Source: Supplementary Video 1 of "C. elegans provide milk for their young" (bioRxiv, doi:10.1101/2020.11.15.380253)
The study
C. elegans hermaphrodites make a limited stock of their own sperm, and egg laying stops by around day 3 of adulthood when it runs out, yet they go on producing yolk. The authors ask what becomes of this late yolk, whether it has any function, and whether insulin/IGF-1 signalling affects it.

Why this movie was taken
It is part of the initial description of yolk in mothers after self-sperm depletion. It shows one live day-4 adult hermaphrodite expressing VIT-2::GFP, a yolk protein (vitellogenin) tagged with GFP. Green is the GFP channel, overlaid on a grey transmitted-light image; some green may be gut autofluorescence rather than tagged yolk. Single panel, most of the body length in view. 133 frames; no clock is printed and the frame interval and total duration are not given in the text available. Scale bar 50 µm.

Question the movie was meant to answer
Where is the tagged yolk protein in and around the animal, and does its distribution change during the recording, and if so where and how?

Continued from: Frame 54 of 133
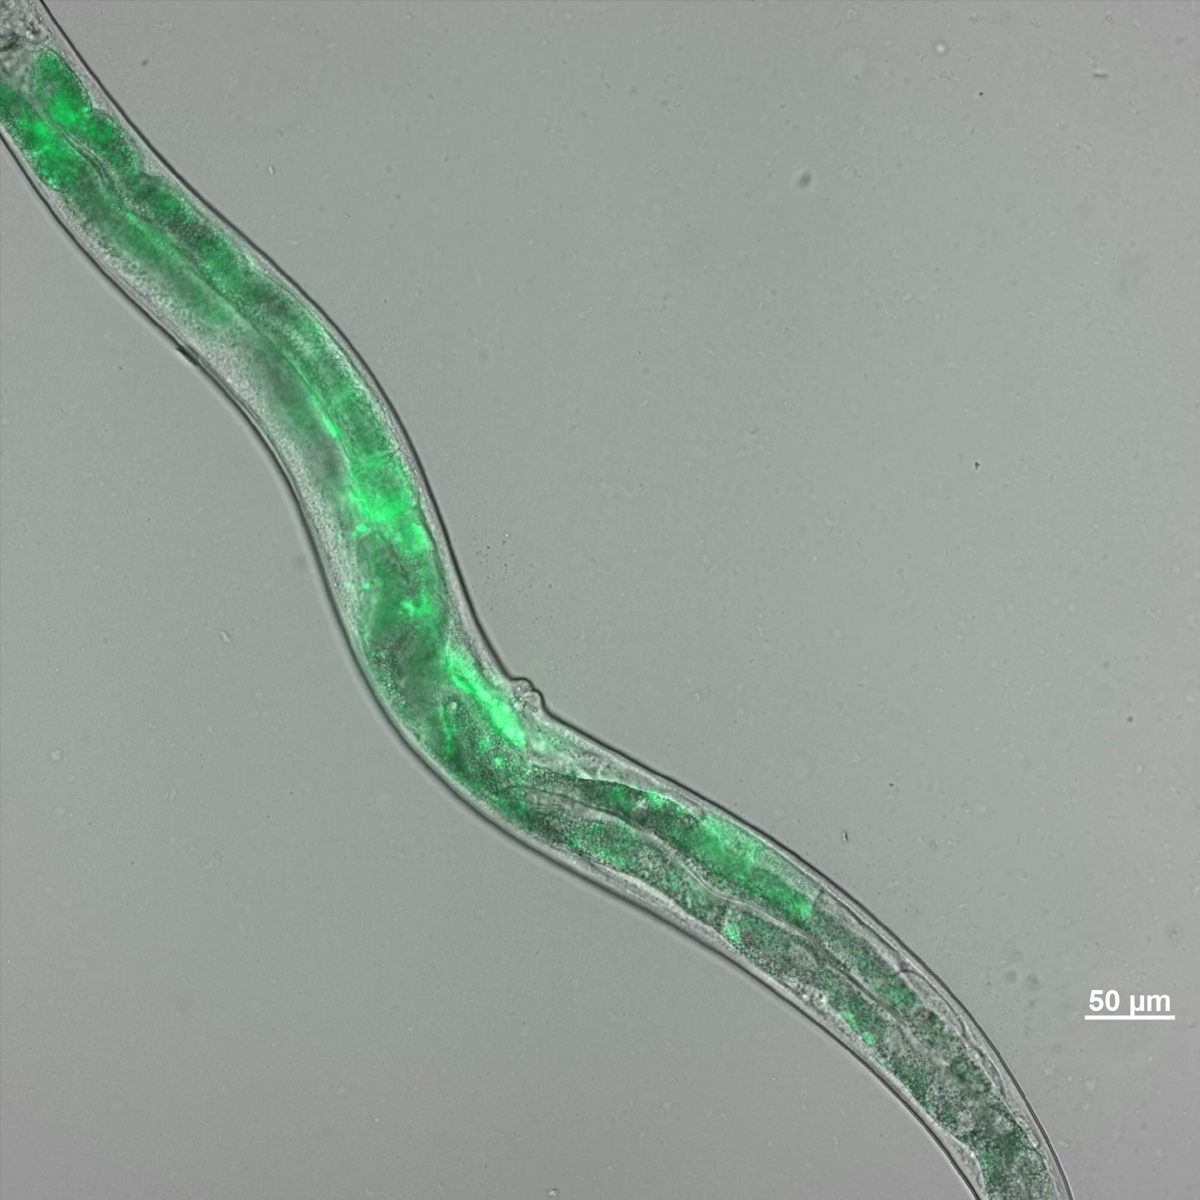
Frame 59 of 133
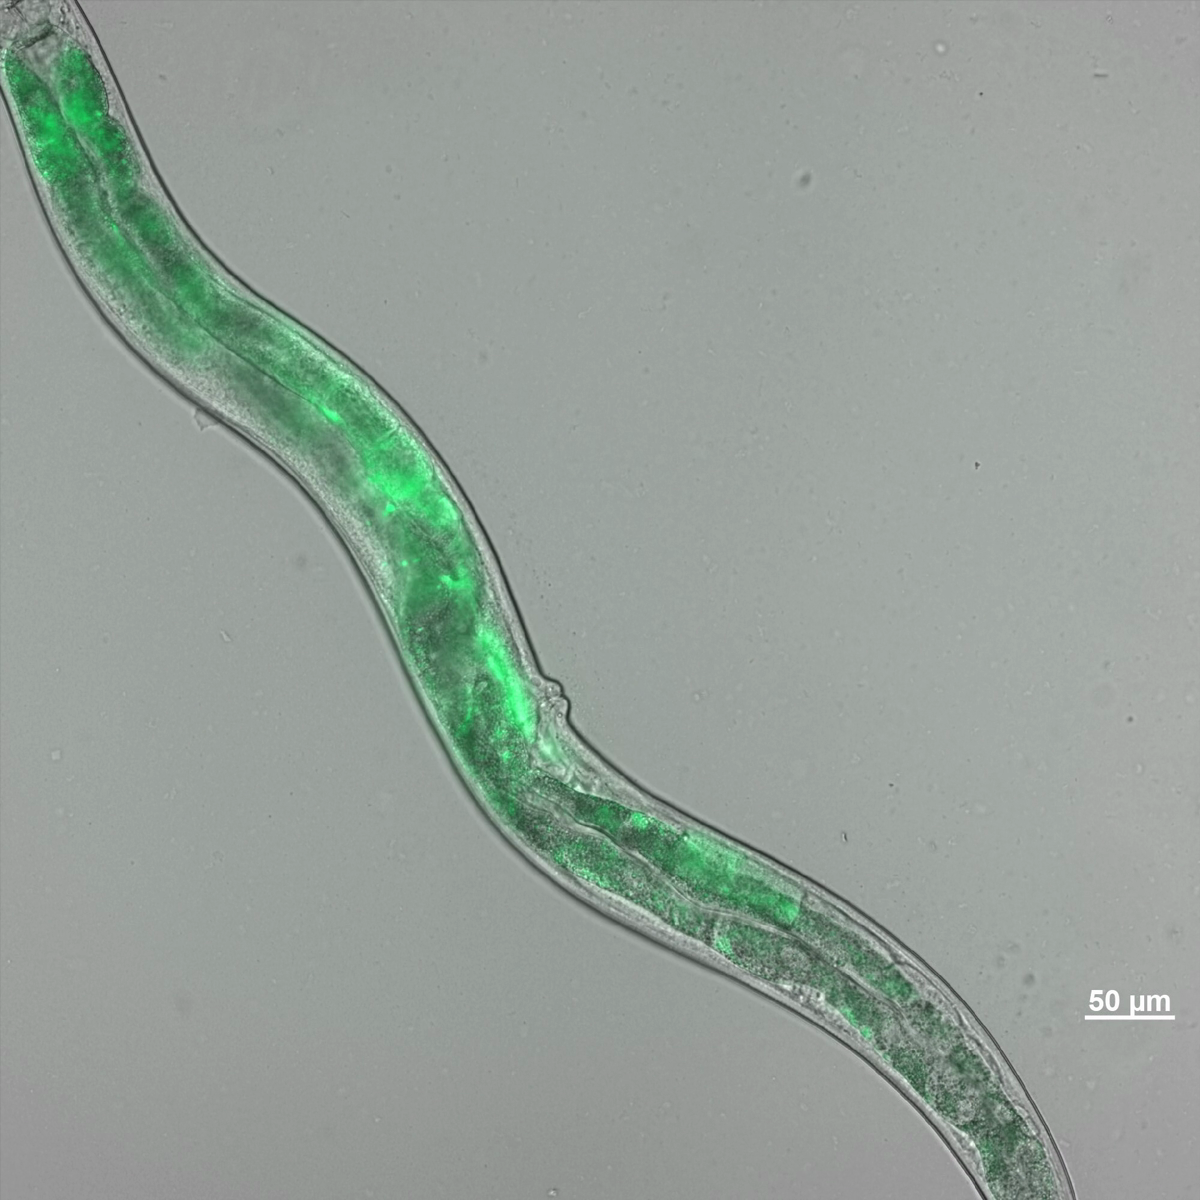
The mother holds her remaining yolk while another body wave sets in. Her dorsal bend travels tailward onto the oocyte-like block, a shallow ventral bend forms farther forward, and the ventral bend around the vulva loosens as its centre moves behind the lips. Body-wall muscles are thus shortening segment by segment, gradually across the interval. No fresh VIT-2::GFP puff appears, and the lips look closed, so the vulva has passed its sharpest ventral bend with no further release so far.

The pool stays bright and keeps its place beside the lips. Its front is still narrow and frayed into parallel strands even as the bend opens, so the recovery of a smooth band seen after the first puff has not yet happened. Folding of the uterine wall remains the likeliest cause, but a small loss of yolk cannot be excluded.

Farther forward, the oocyte-like block keeps its boundary, and the bright patches behind it ride along with only slight changes in shape. I see no yolk moving from there into the uterus.

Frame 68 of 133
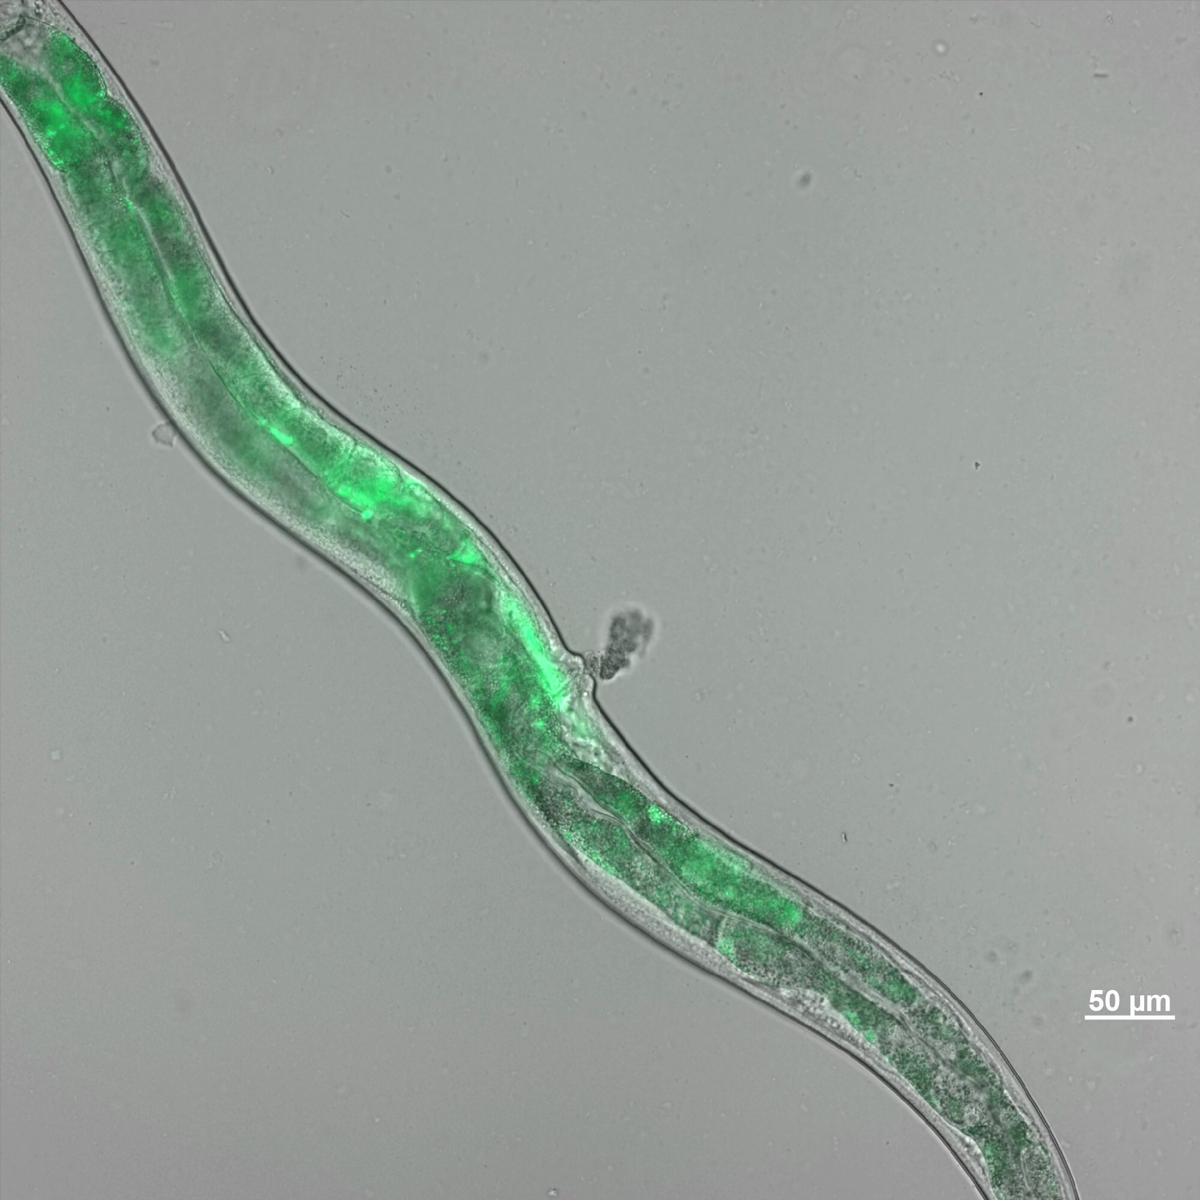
The mother vents a third time, abruptly and in bulk. After a stretch with nothing outside, a dense, grainy plume about 40 µm long stands off the vulval lips in this last frame, joined to them by a narrow neck. That is the clearest sign yet that material comes through the vulva, and it has no eggshell. The plume shows no obvious VIT-2::GFP yet, as the first puff did not at its first appearance. If the two channels are exposed in turn, fast ejection could fall between them; the labelled pool still seen inside may then be its state just before release, so I cannot yet say how much has left.

This pulse comes with the ventral bend almost gone and the body nearly straight, so a strong ventral bend is not required. Her body wave has also been slowing. In egg laying, VC motor neurons are known to slow locomotion while the vulval muscles contract (PMC5142809); the same could apply here, but she also rested earlier without venting. A quick vulval and uterine muscle contraction probably drives the ejection.

The pool had recovered a smooth outline beforehand, supporting folding over loss. With ejection it looks narrower and finely creased beside the lips, as uterine squeezing would do.

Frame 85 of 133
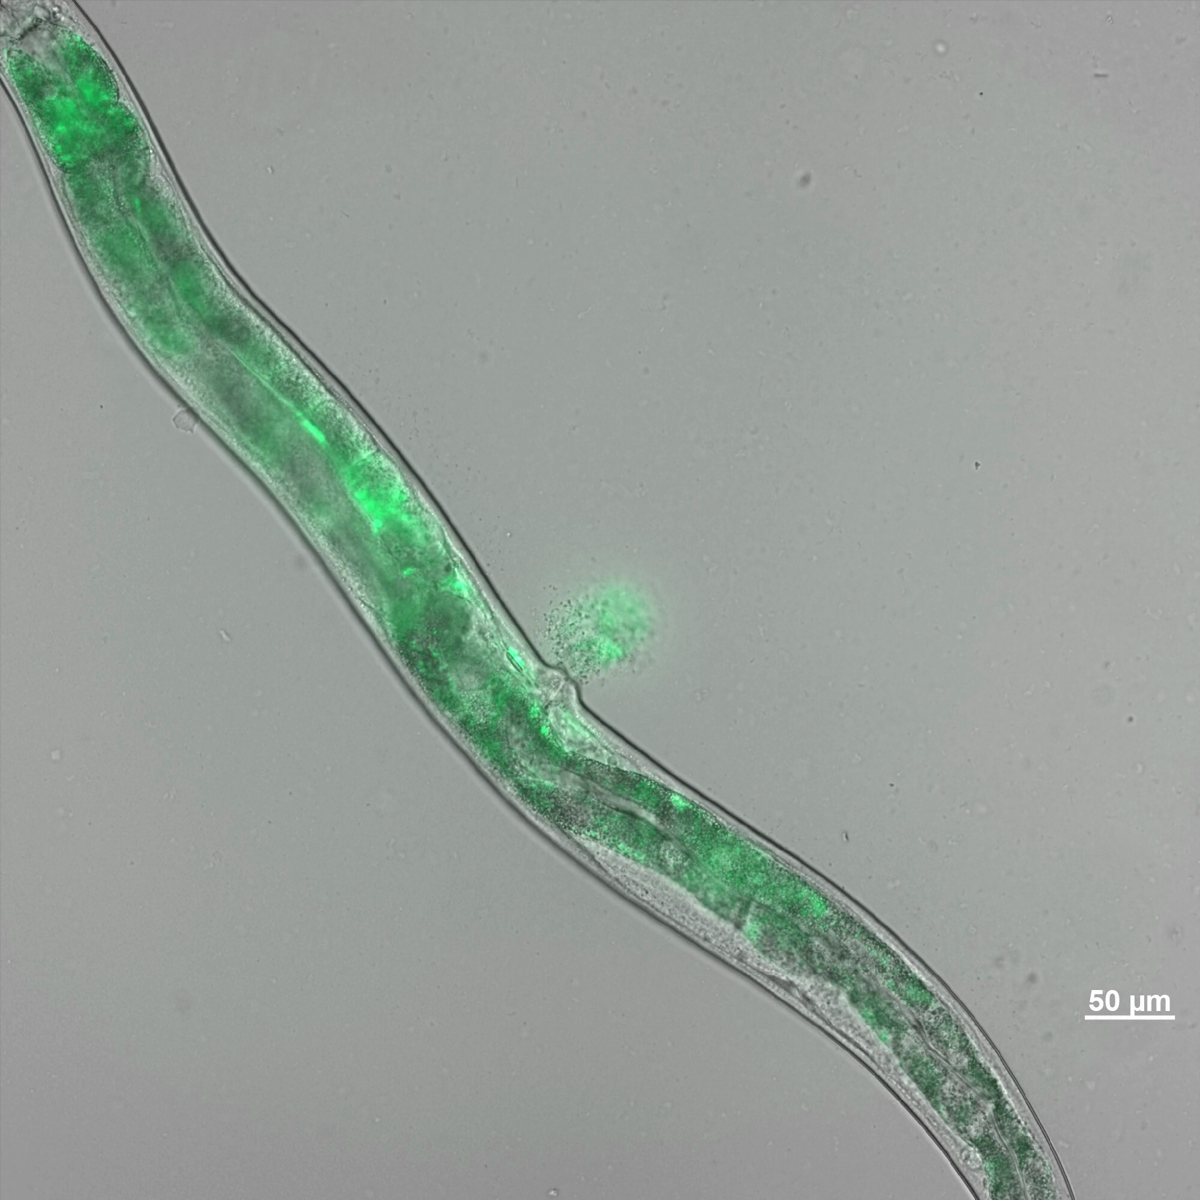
The mother has now emptied most of her uterine yolk through the vulva, in two bulk pulses. In the next frame the plume lights up with VIT-2::GFP, confirming it as yolk, while the bright pool beside the lips loses more than half its area in that single step. This matched loss and gain is the strongest evidence yet that the pool lay in the uterine lumen.

The cloud then loosens into grains with little change in total signal until frame 82, when a fresh dark clump appears at the lips and a faint labelled streak broadens between the remnant and the base of the vulva. By the following frame the new material is labelled, the signal outside has risen by nearly half, and the remnant has shrunk again to a sliver. This is a fourth pulse, smaller than the third. She lies almost still and nearly straight from one pulse to the other and bends again only afterwards, which favours vulval and uterine muscle contraction over body bending as the driver.

The oocyte-like block farther forward stays bright, so its yolk is held separately. The gut also keeps its signal, though autofluorescence may contribute there.

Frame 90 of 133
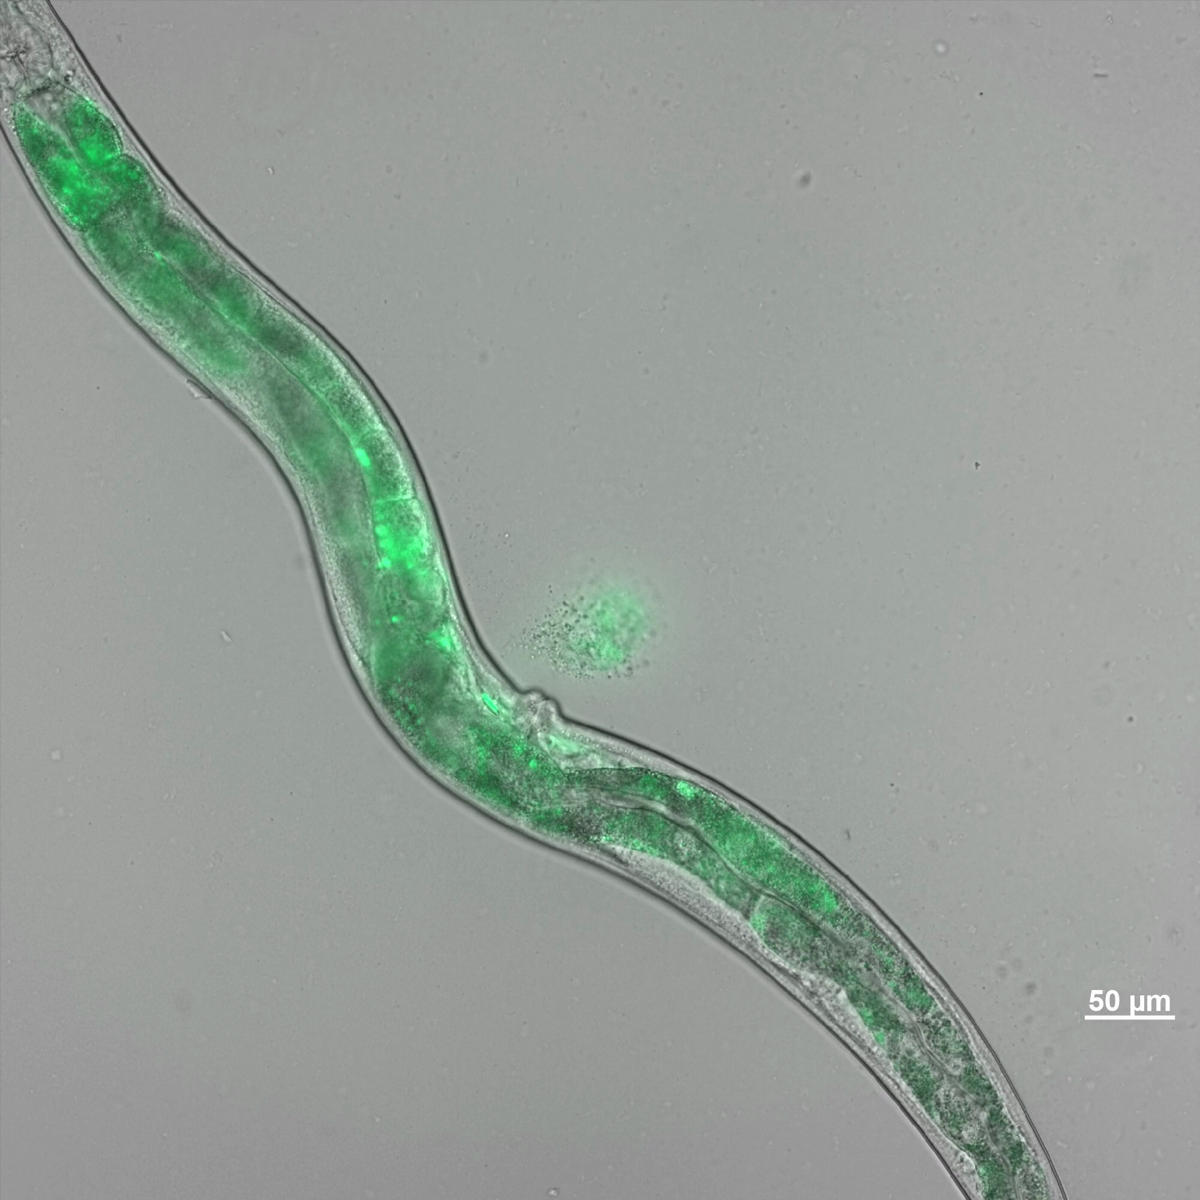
The mother has resumed bending with a nearly empty uterus, and she releases no more yolk. Her ventral bend now forms behind the vulva, deepens, and passes headward across it, while a dorsal bend deepens ahead of it; the posterior body moves little. Her body wave has thus reversed, as at the start of backward crawling, although the vulval region has hardly slipped along her track yet. The vulva again turns from dorsal to ventral bending, as at the first two puffs, but there the wave was running tailward. No new plume forms. That fits depletion of the releasable pool, although the vulval muscles may simply not have contracted, or the reversed wave may not favour release.

The lips draw slightly away while the labelled VIT-2::GFP cloud stays almost in place, so the expelled yolk is now free of her body. Its grains thin out on the side facing her, probably stirred by her movement, and the haze broadens. The small bright sliver ahead of the vulva persists.

Farther forward, the oocyte-like block stays bright and the straight boundary ahead of it sharpens, again fitting stacked oocytes. Bright droplets at its rear edge become more distinct, but none moves toward the uterus, so I see no refilling.

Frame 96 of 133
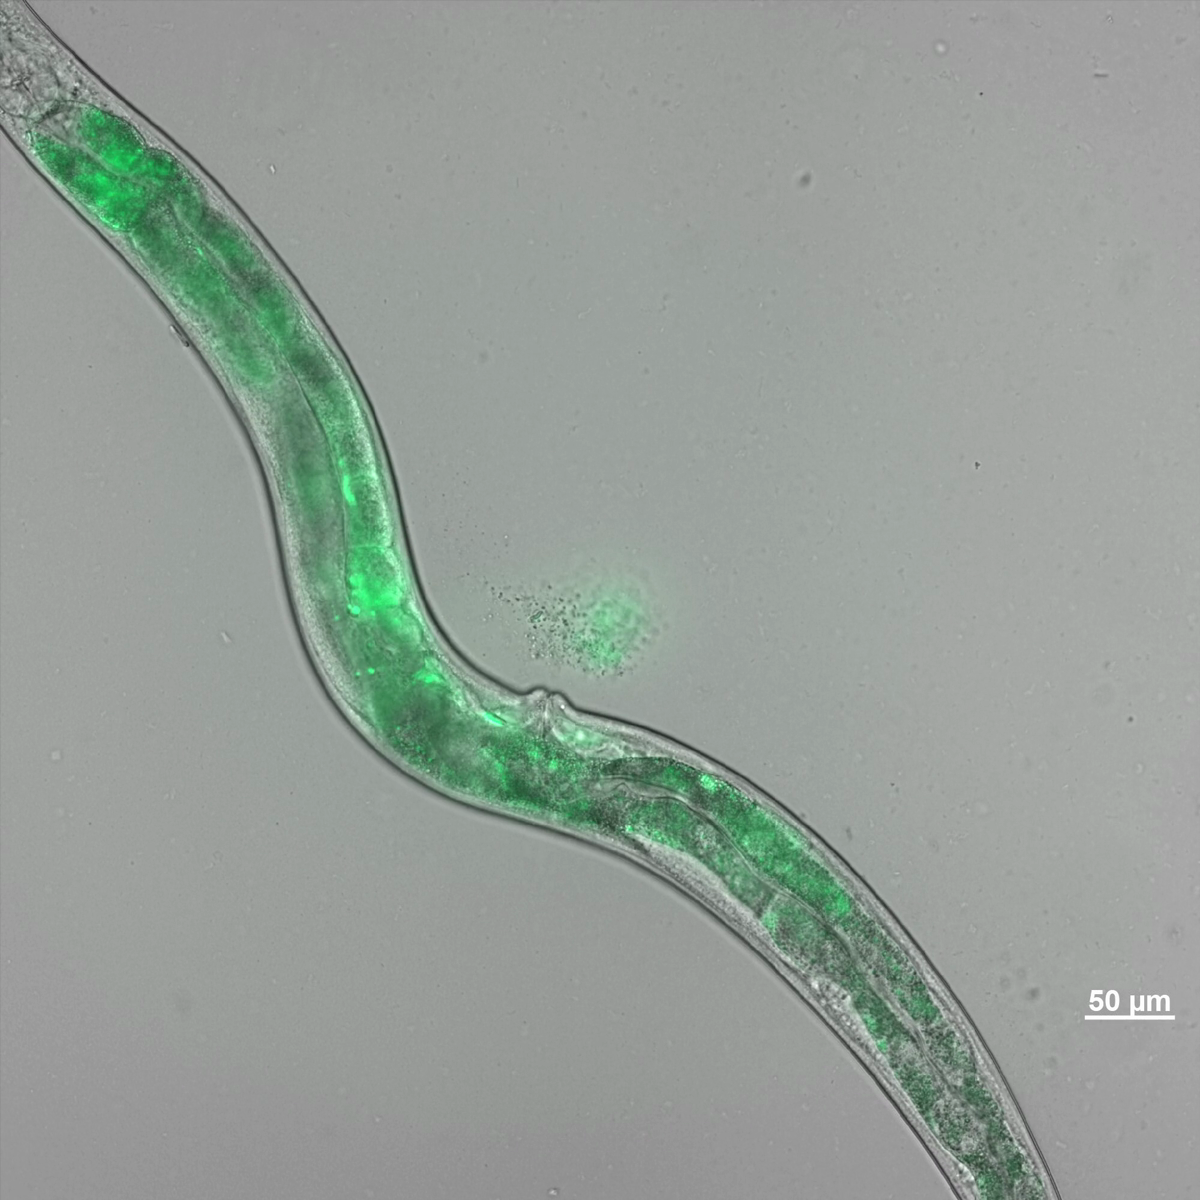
The mother keeps her nearly empty uterus closed to release while her reversed body wave creeps on. Ventral body-wall muscles hold a sharp bend around the vulva whose centre shifts gradually headward, the shallow ventral bend farther forward flattens, and the anterior body swings dorsally and slightly tailward. The VIT-2::GFP slivers beside the lips persist without visible refilling, and no fresh puff emerges, so depletion or absent vulval muscle contraction both remain possible.

Outside, the dark grains spread gradually toward the withdrawing anterior body, while the VIT-2::GFP haze stays almost in place and spreads slightly. Her movement is probably drawing fluid and grains after it. The two only partly overlap, so the expelled material may be mixed, with some grains carrying little tagged yolk, although differences in focus could also separate them.

Farther forward, the oocyte-like block stays bright and the small deposit beside the gut stretches into a streak again, consistent with soft yolk deformed by bending. Droplets behind the block become clearer, but none travels toward the uterus.

